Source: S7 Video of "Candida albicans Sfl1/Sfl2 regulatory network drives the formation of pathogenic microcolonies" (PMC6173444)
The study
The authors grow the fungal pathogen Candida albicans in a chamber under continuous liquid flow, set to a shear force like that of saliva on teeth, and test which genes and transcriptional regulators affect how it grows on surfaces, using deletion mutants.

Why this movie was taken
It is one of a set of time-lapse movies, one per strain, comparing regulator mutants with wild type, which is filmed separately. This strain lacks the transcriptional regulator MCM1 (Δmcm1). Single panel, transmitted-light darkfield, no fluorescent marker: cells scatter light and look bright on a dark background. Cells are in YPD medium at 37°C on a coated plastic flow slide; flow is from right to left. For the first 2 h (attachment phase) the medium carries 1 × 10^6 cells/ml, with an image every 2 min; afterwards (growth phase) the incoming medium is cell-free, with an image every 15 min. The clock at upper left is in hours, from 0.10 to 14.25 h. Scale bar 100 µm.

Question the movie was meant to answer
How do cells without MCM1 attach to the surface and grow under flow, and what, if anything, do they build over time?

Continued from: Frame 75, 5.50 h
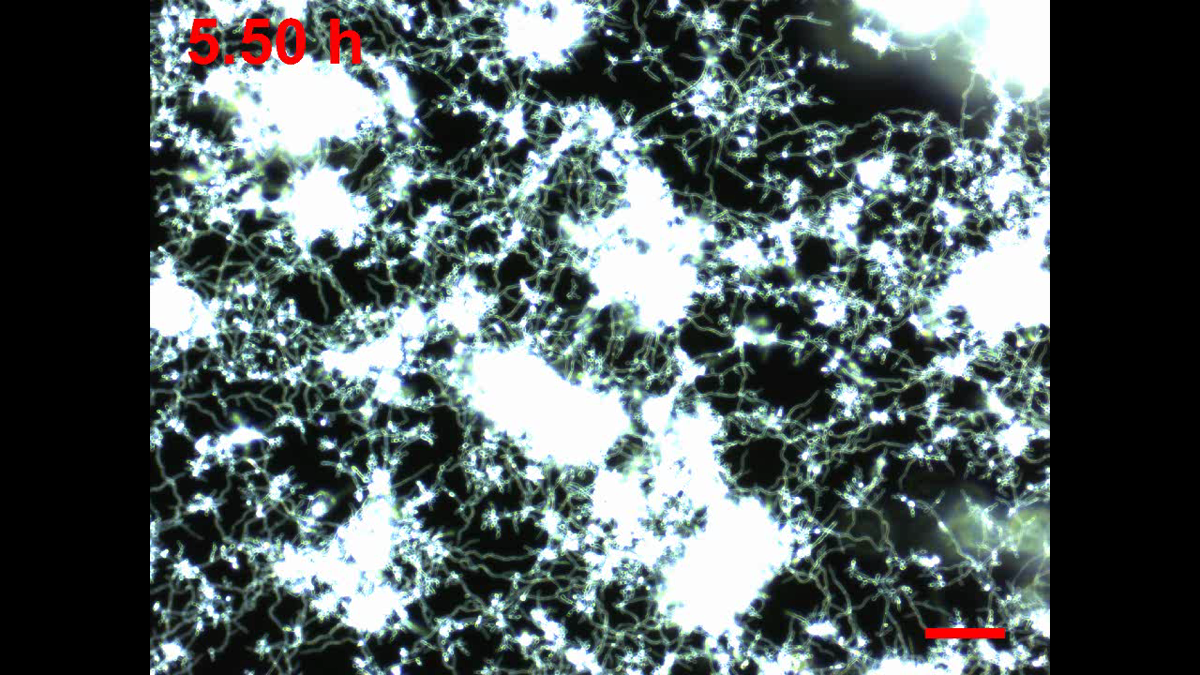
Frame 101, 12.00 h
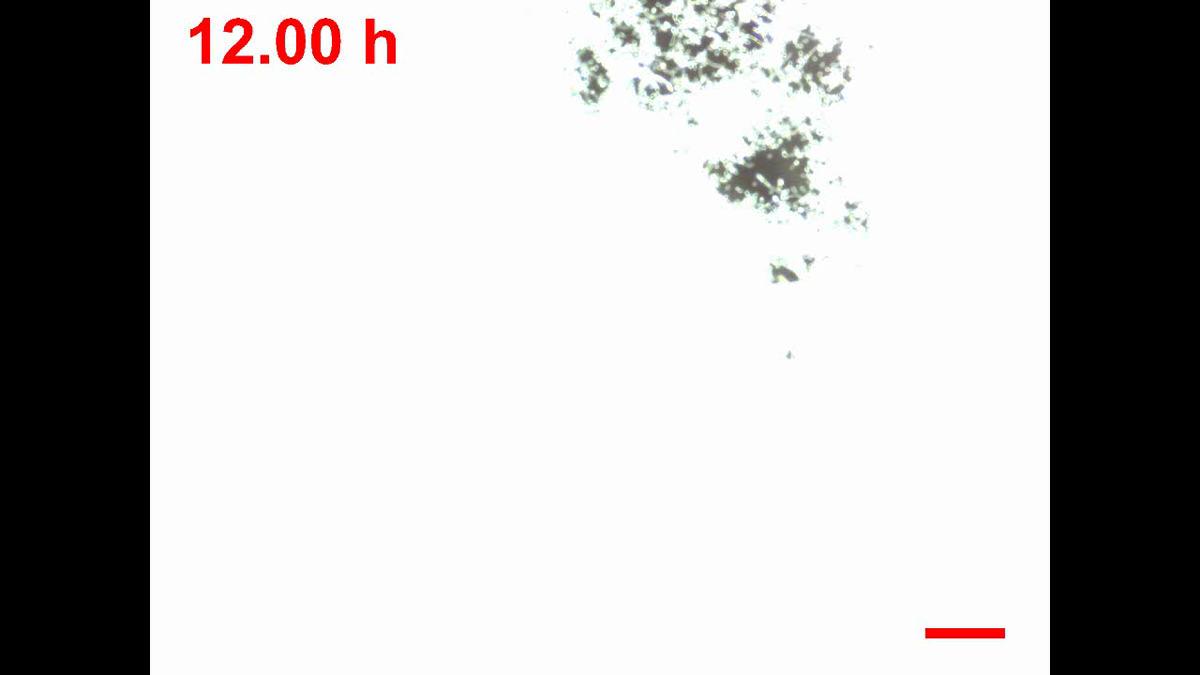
The *mcm1* mutant cells first close their mesh into a near-continuous biofilm, whose cover then proves unstable. From 5.75 h blurred masses reach across the whole upper edge and the upper upstream side, still there at 6.50 h, so part of the cover is raised, attached biofilm hanging over the plastic and not growth on it. Elsewhere clumps merge and windows shrink in focus. By 7.75 h windows remain mainly at the downstream, lower side and in one upstream patch, and by 8.75 h few are left. With cell-free medium, budding and hyphal growth probably drive most of this, so Mcm1 appears dispensable for dense coverage. Scattering then saturates, hiding thickness and the yeast-to-hypha balance.

The cover is not permanent. A line of small gaps crosses the upper upstream part at 9.75 h and is closed by 10.00 h, too fast for growth alone and more like a layer shifting. A broken opening about 350 µm across, absent at 11.75 h, appears there at 12.00 h. Sharp compact cells remain inside, so shear probably peeled off or displaced overlying biofilm and spared some surface-bound cells. Cohesion could be failing under drag or as buried cells starve.

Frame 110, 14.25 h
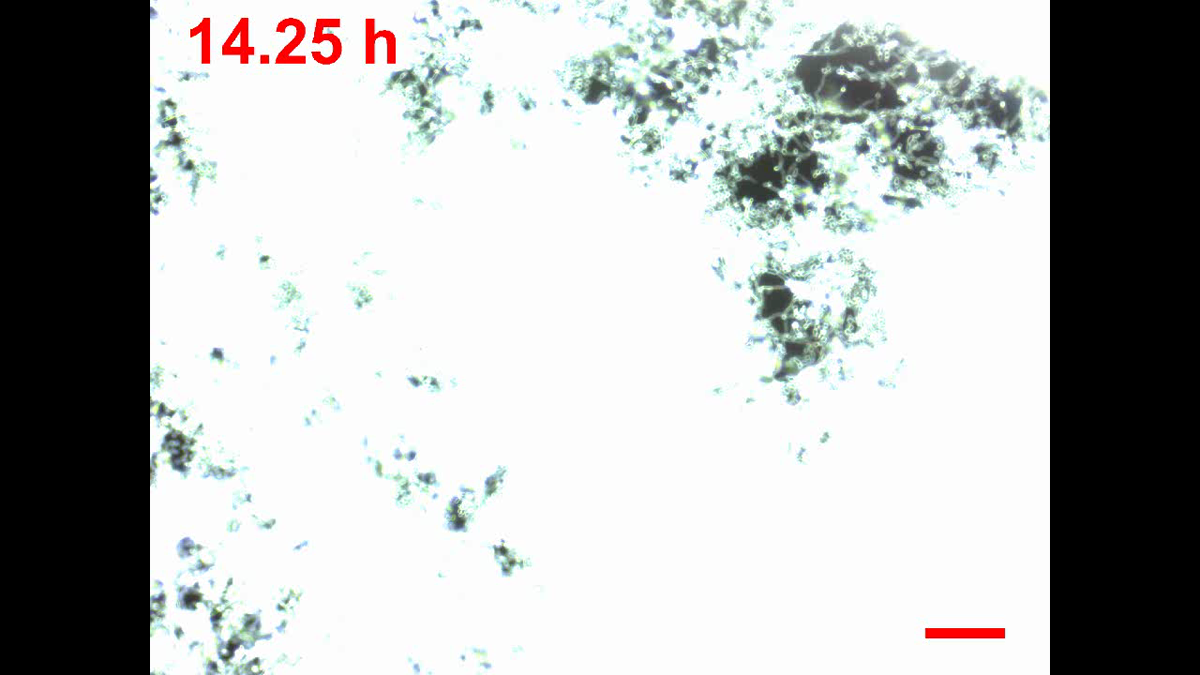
The *mcm1* mutant biofilm closes over its opening and then loses cover across a much wider area, probably because an upper layer rides loosely above a patchy, surface-bound one. The opening is mostly hidden by 12.25 h and completely by 12.50 h, faster than budding or tip growth could plausibly fill it. At 13.75 h it reappears in the same place, with a similar short rod-like cell and matching cells at its margin, although a filament bearing oval cells now enters what looked bare. The plastic there was therefore probably roofed over rather than recolonized. That favours a shifting raised layer over permanent peeling, and means the near-complete cover seen earlier overstated surface colonization.

Many more gaps open at the same moment, upstream and along the downstream side, together about a fifth of the field, as expected if shear tore away or displaced overlying biofilm. Inside them, filaments span bare plastic among abundant compact oval cells, supporting mixed filamentous and yeast growth without Mcm1. From 13.75 to 14.25 h the base holds while the gaps shrink to about an eighth of the field, perhaps through continued budding, resettling cells or the overlying layer creeping back.

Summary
*C. albicans* colonizes a surface under flow by adhering, germinating, cohering and proliferating. Cells lacking Mcm1 did all four. Yeast-form singles and doublets were held on the plastic from 0.10 h, and settled objects rose about fourfold by 0.63 h, mainly by arrival. Germ tubes were widespread from about 0.5 h and lengthened at roughly 20 µm/h, reaching about 30 µm by 1.57 h while most mother cells stayed fixed. Aggregates meanwhile landed, thickened, and sometimes loosened or tore free.

Once the medium was cell-free, residents drove most expansion, although shed aggregates were still caught and lost near 2.75–3.00 h. Filaments crossed into a mesh by 4.25 h, and by 5.50 h compact bodies, probably lateral yeast buds, had multiplied along them. Raised biofilm overhung the field from about 5 h. Cover was nearly continuous by 8.75 h, although scattering saturated and hid thickness. A wide opening appeared at 12.00 h, was hidden by 12.50 h, and reappeared at 13.75 h among many other gaps. After the last note, the gaps were nearly all covered by 14.50 h, some reopened in the same places at 15.50 h, and all were hidden from 17.50 h. This suggests a loosely held upper layer above a patchier base.

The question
Cells without Mcm1 attach as singles, doublets and aggregates (0.10–1.57 h), mostly hold against shear, germinate (0.63 h), and build a dense, mixed biofilm of filaments and probable yeast (5.50 h). Late gaps (12.00–14.25 h) show that this cover is unstable or partly raised.

Beside the separately filmed wild type, the mutant is more filamentous and holds on better. Wild-type germ tubes lengthened at about 6–7 µm/h during 0.63–1.57 h, a third of the mutant rate. Both strains covered similar areas at 2 h (about 13% wild type, 16% mutant), but by 5.50 h wild type had lost many cells and covered 6%, against 74% for the mutant. Wild type later grew as scattered microcolonies with wide bare gaps. In related flow work, hyperfilamentous mutants likewise detached less and built more biomass (PMC6707306). Retention and growth after attachment, more than capture, therefore seem to set the difference. This is one field per strain without complementation, and an earlier report calls MCM1 essential (cited in PMC2253631), so compensating mutations are possible. True hyphae versus pseudohyphae remain unconfirmed.

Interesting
1. About 84% of germ tubes point within 60° of upstream at 0.63 h, in fixed mother cells that landed compact. Wild type shows the same bias (82%), so Mcm1 is probably not involved. Polarity may respond to flow or to how the cell stuck. I am confident of the bias, unsure of its cause. Stop or reverse the flow after attachment and measure tube angles.

2. Compact bodies multiply at fixed sites along filaments from about 3 to 5.5 h. Wild-type filaments also become beaded with compact cells, and others saw profuse budding from wild-type hyphae (PMC5715965), so the mutant may differ in timing and amount only. I am fairly confident of local growth, less so of the yeast identity. Stain septa with calcofluor, track lateral buds, and test an MCM1-restored strain.

3. The opening seen at 12.00 h is covered by 12.50 h and returns at 13.75 h in the same place with some matching cells. A tethered canopy may shift over poorly colonized plastic, which could promote dispersal. I am moderately sure. Image side views by confocal, vary shear, and collect effluent to count shed cells and aggregates.

